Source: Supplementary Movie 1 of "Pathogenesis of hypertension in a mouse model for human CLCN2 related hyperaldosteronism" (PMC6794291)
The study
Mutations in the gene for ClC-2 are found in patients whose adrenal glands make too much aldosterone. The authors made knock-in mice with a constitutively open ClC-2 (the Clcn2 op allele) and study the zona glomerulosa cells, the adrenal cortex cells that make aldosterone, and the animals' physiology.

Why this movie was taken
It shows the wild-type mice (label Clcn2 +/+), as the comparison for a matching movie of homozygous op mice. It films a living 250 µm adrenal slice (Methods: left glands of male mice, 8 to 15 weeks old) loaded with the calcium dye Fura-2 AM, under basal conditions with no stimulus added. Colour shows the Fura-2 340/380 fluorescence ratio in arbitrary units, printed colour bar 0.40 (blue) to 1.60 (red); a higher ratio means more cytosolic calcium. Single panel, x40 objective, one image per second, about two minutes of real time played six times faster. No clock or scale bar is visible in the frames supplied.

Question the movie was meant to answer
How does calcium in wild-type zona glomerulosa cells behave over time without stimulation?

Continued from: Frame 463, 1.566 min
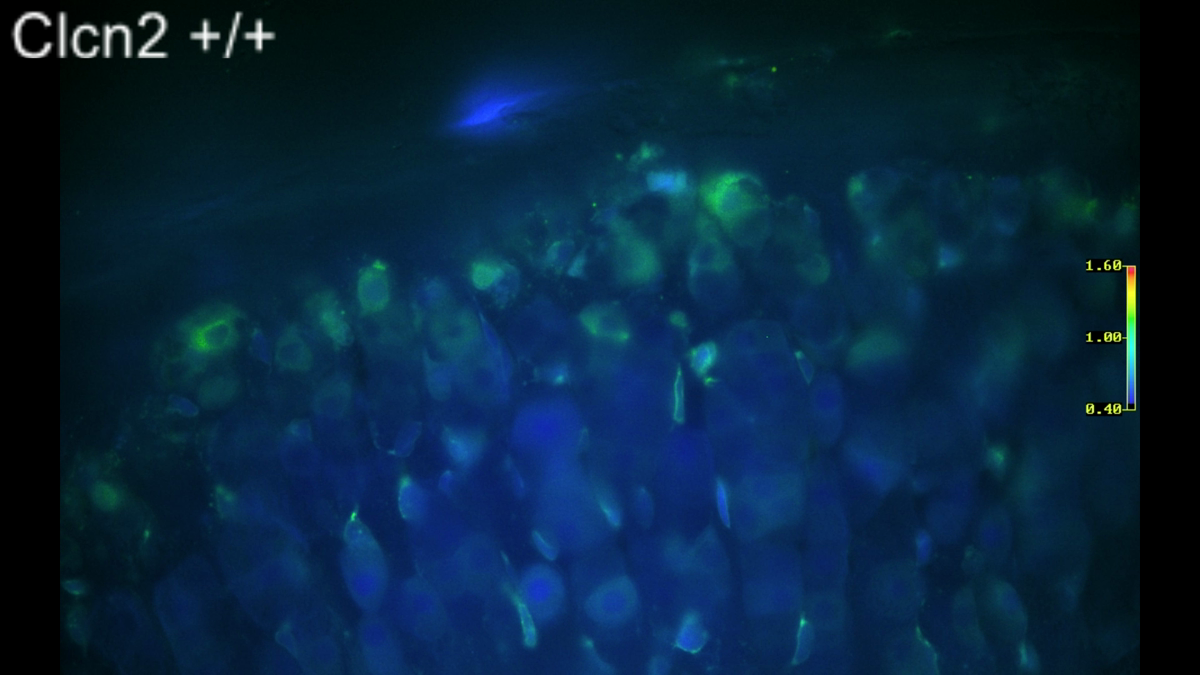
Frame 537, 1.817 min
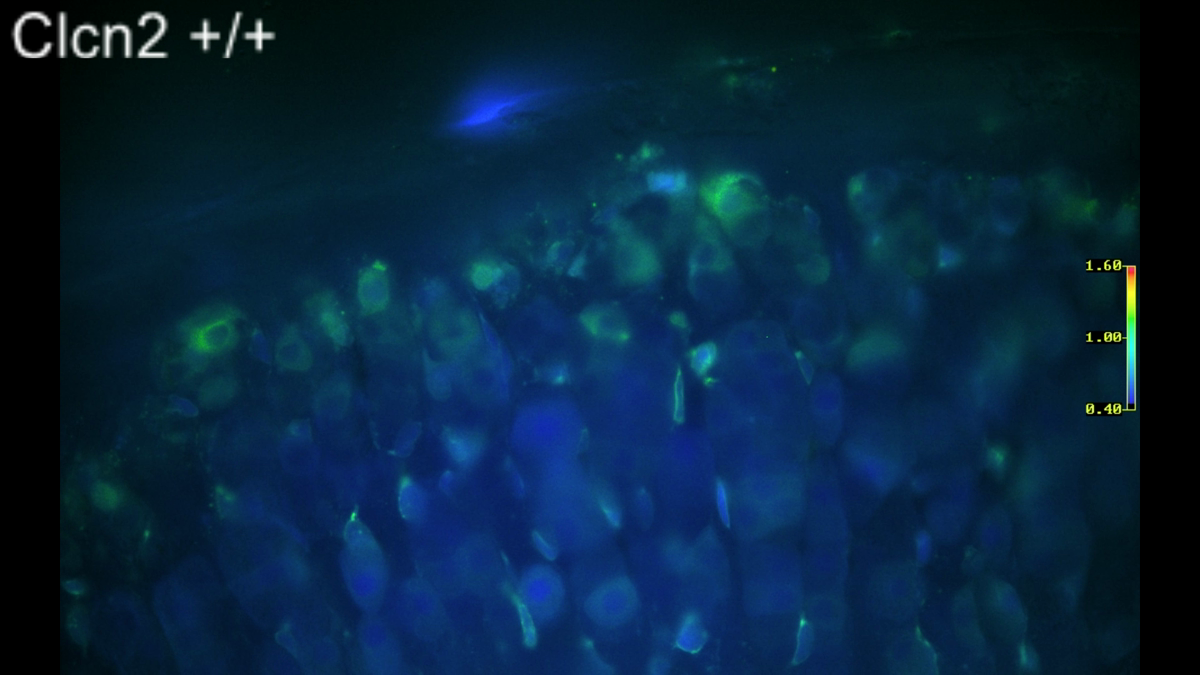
The glomerulosa cells remain free of calcium spikes for about 15 more seconds. No cell beneath the capsule starts or passes on a rise in Fura-2 ratio, and the rimmed cells keep their pattern. The small residual differences, mostly among inner cells, are only flicker. With one image per second, a plateau, a slow burst or a spike lasting a second or more should have shown. The soft-edged subcapsular cell drifts on down to about 0.84, and one of the bright small cells near it now reads slightly lower too, near 0.90.

The recording is close to its stated two minutes without any upward drift, so any resting calcium entry, including whatever normally gated ClC-2 promotes, is probably still matched by removal. Rare spontaneous bursts remain possible.

The ratio is uncalibrated, so the movie shows a level toward the bottom of the scale in most cells, not an absolute concentration.

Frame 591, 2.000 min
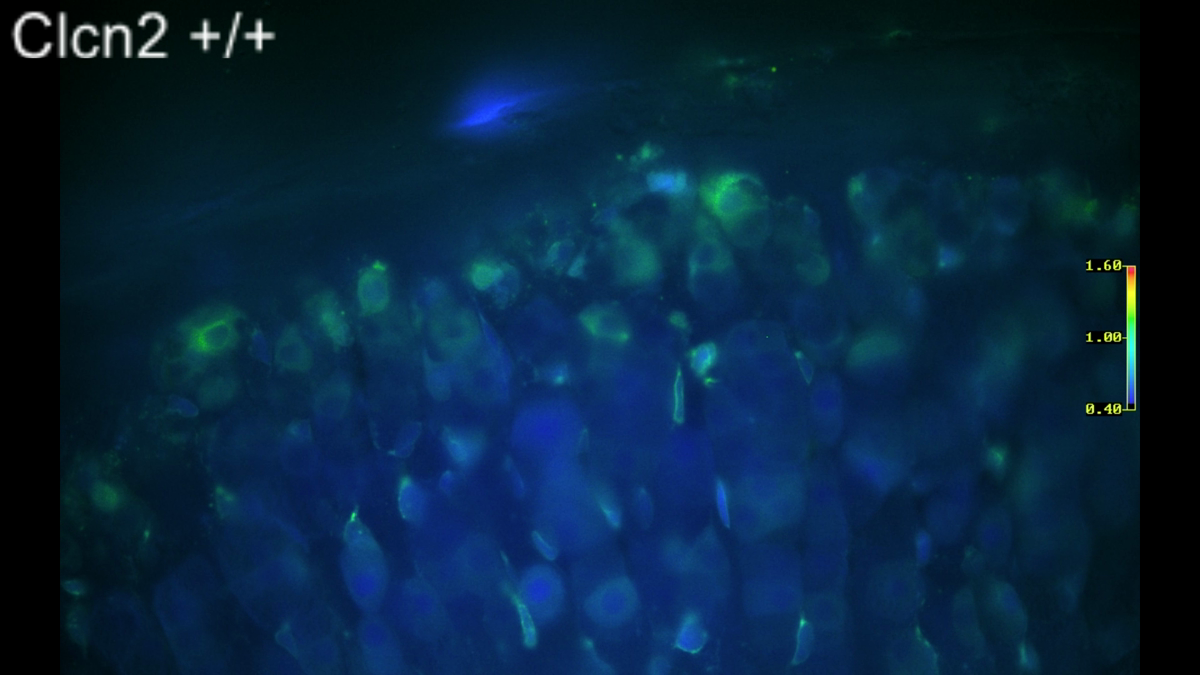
The glomerulosa cells finish the recording without having fired a visible calcium spike. Over these last 11 seconds, no cell beneath the capsule starts or passes on a rise in Fura-2 ratio. The rimmed cells keep their pattern, and the inner cords show only flicker. At one image per second, a plateau, a slow burst or a spike lasting a second or more should have shown.

Most cells end close to where they began. The exceptions are downward: one soft-edged subcapsular cell and the patch beside it have slipped from about 0.95 to below 0.85 over two minutes, with no rise between. Falling calcium is one explanation; dye loss or a small shift of the slice could contribute.

Without added stimulus, then, these wild-type cells show differing levels and no sustained, repeated or coordinated activity. Potassium conductance probably outweighs current through normally gated ClC-2, which would leave calcium entry, and the aldosterone synthesis it drives, available for angiotensin II or potassium to raise. Neither voltage nor hormone is measured, so that link, and ClC-2's role, rest on the op comparison and other experiments.

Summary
Aldosterone-producing glomerulosa cells sit beneath the capsule, outside the fasciculata cords. From other work, potassium channels keep them hyperpolarised (PMC4428839); angiotensin II or raised potassium depolarises them, voltage-gated calcium channels open, and the calcium that enters drives aldosterone synthesis (PMC12598149). ClC-2 can depolarise them by letting chloride leave (PMC12852535).

In this unstimulated wild-type slice, glomerulosa cells differed from one another but did not spike. At 0.000 min most had low Fura-2 ratios, about 0.7 under the capsule and 0.6 in the deep cords, and a scattered minority read near 1.0 or above. The same broad pattern remained at 0.414, 0.590, 1.112 and 2.000 min, with no rise, wave or grouped burst. The changes seen were downward: a slender, probably stromal profile between the cords fell from about 0.75 to 0.67 between roughly 0.2 and 0.37 min and then stayed level, and one soft-edged subcapsular cell, with a patch beside it, slipped slowly from about 0.95 to below 0.85 by the end. The rimmed, highest-ratio cell held near 1.1, so general bleaching does not explain those falls. Resting calcium entry was probably matched by removal, with potassium conductance outweighing current through normally gated ClC-2, but voltage and current were not measured. The labels are real time: about 118 successive images, one per second, fill the two minutes.

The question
Without stimulation, wild-type glomerulosa cells held different but largely stable Fura-2 ratios, with no visible sustained, repeated or coordinated calcium activity. The movie answers this well for this slice and these two minutes: images a second apart show no rise in any subcapsular cell. The matching op movie, judged in the same way, shows many glomerulosa cells above 1.0 and several whose ratio rises and falls over seconds, so such events would have been recognised here. Low basal activity agrees with other wild-type slices, where few glomerulosa cells spike without angiotensin II (PMC7125102, PMC6856192). Events shorter than a second, small changes in poorly loaded cells, and bursts more than two minutes apart could be missed. One slice cannot show how typical this is; ratio traces for each cell across several animals would. The movie does not show that these cells can still respond to a stimulus, and the two movies together do not show the membrane voltage through which ClC-2 would act.

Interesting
1. Many glomerulosa cells, especially a scattered few, read higher than most fasciculata cells throughout. They may keep different resting calcium, or differ in dye handling, autofluorescence or injury. The pattern is clear; the cause is uncertain. Calcium-free solution, ionomycin calibration and a viability dye, followed by CYP11B2 staining of the same cells, would separate these.

2. Several glomerulosa cells keep a high-ratio rim around a lower-ratio nucleus, and some inner cells show a similar nuclear contrast, as do cells in the op slice. Because free calcium should even out, organelle-trapped dye or mitochondrial autofluorescence may contribute. The pattern is fairly certain; its source is a guess. Unloaded slices, a mitochondrial marker and a cytosolic genetically encoded calcium sensor would test it.

3. Several slender profiles between the cords read higher than neighbouring steroid-producing cells, and one of them dropped within about ten seconds while its neighbours held steady. They could be endothelial or other stromal cells with their own calcium signals, though different background is also possible for the steady ones. Their identity is probable; the single fall is clear, its cause uncertain. Endothelial staining and background-corrected, calibrated Fura-2 imaging would help.

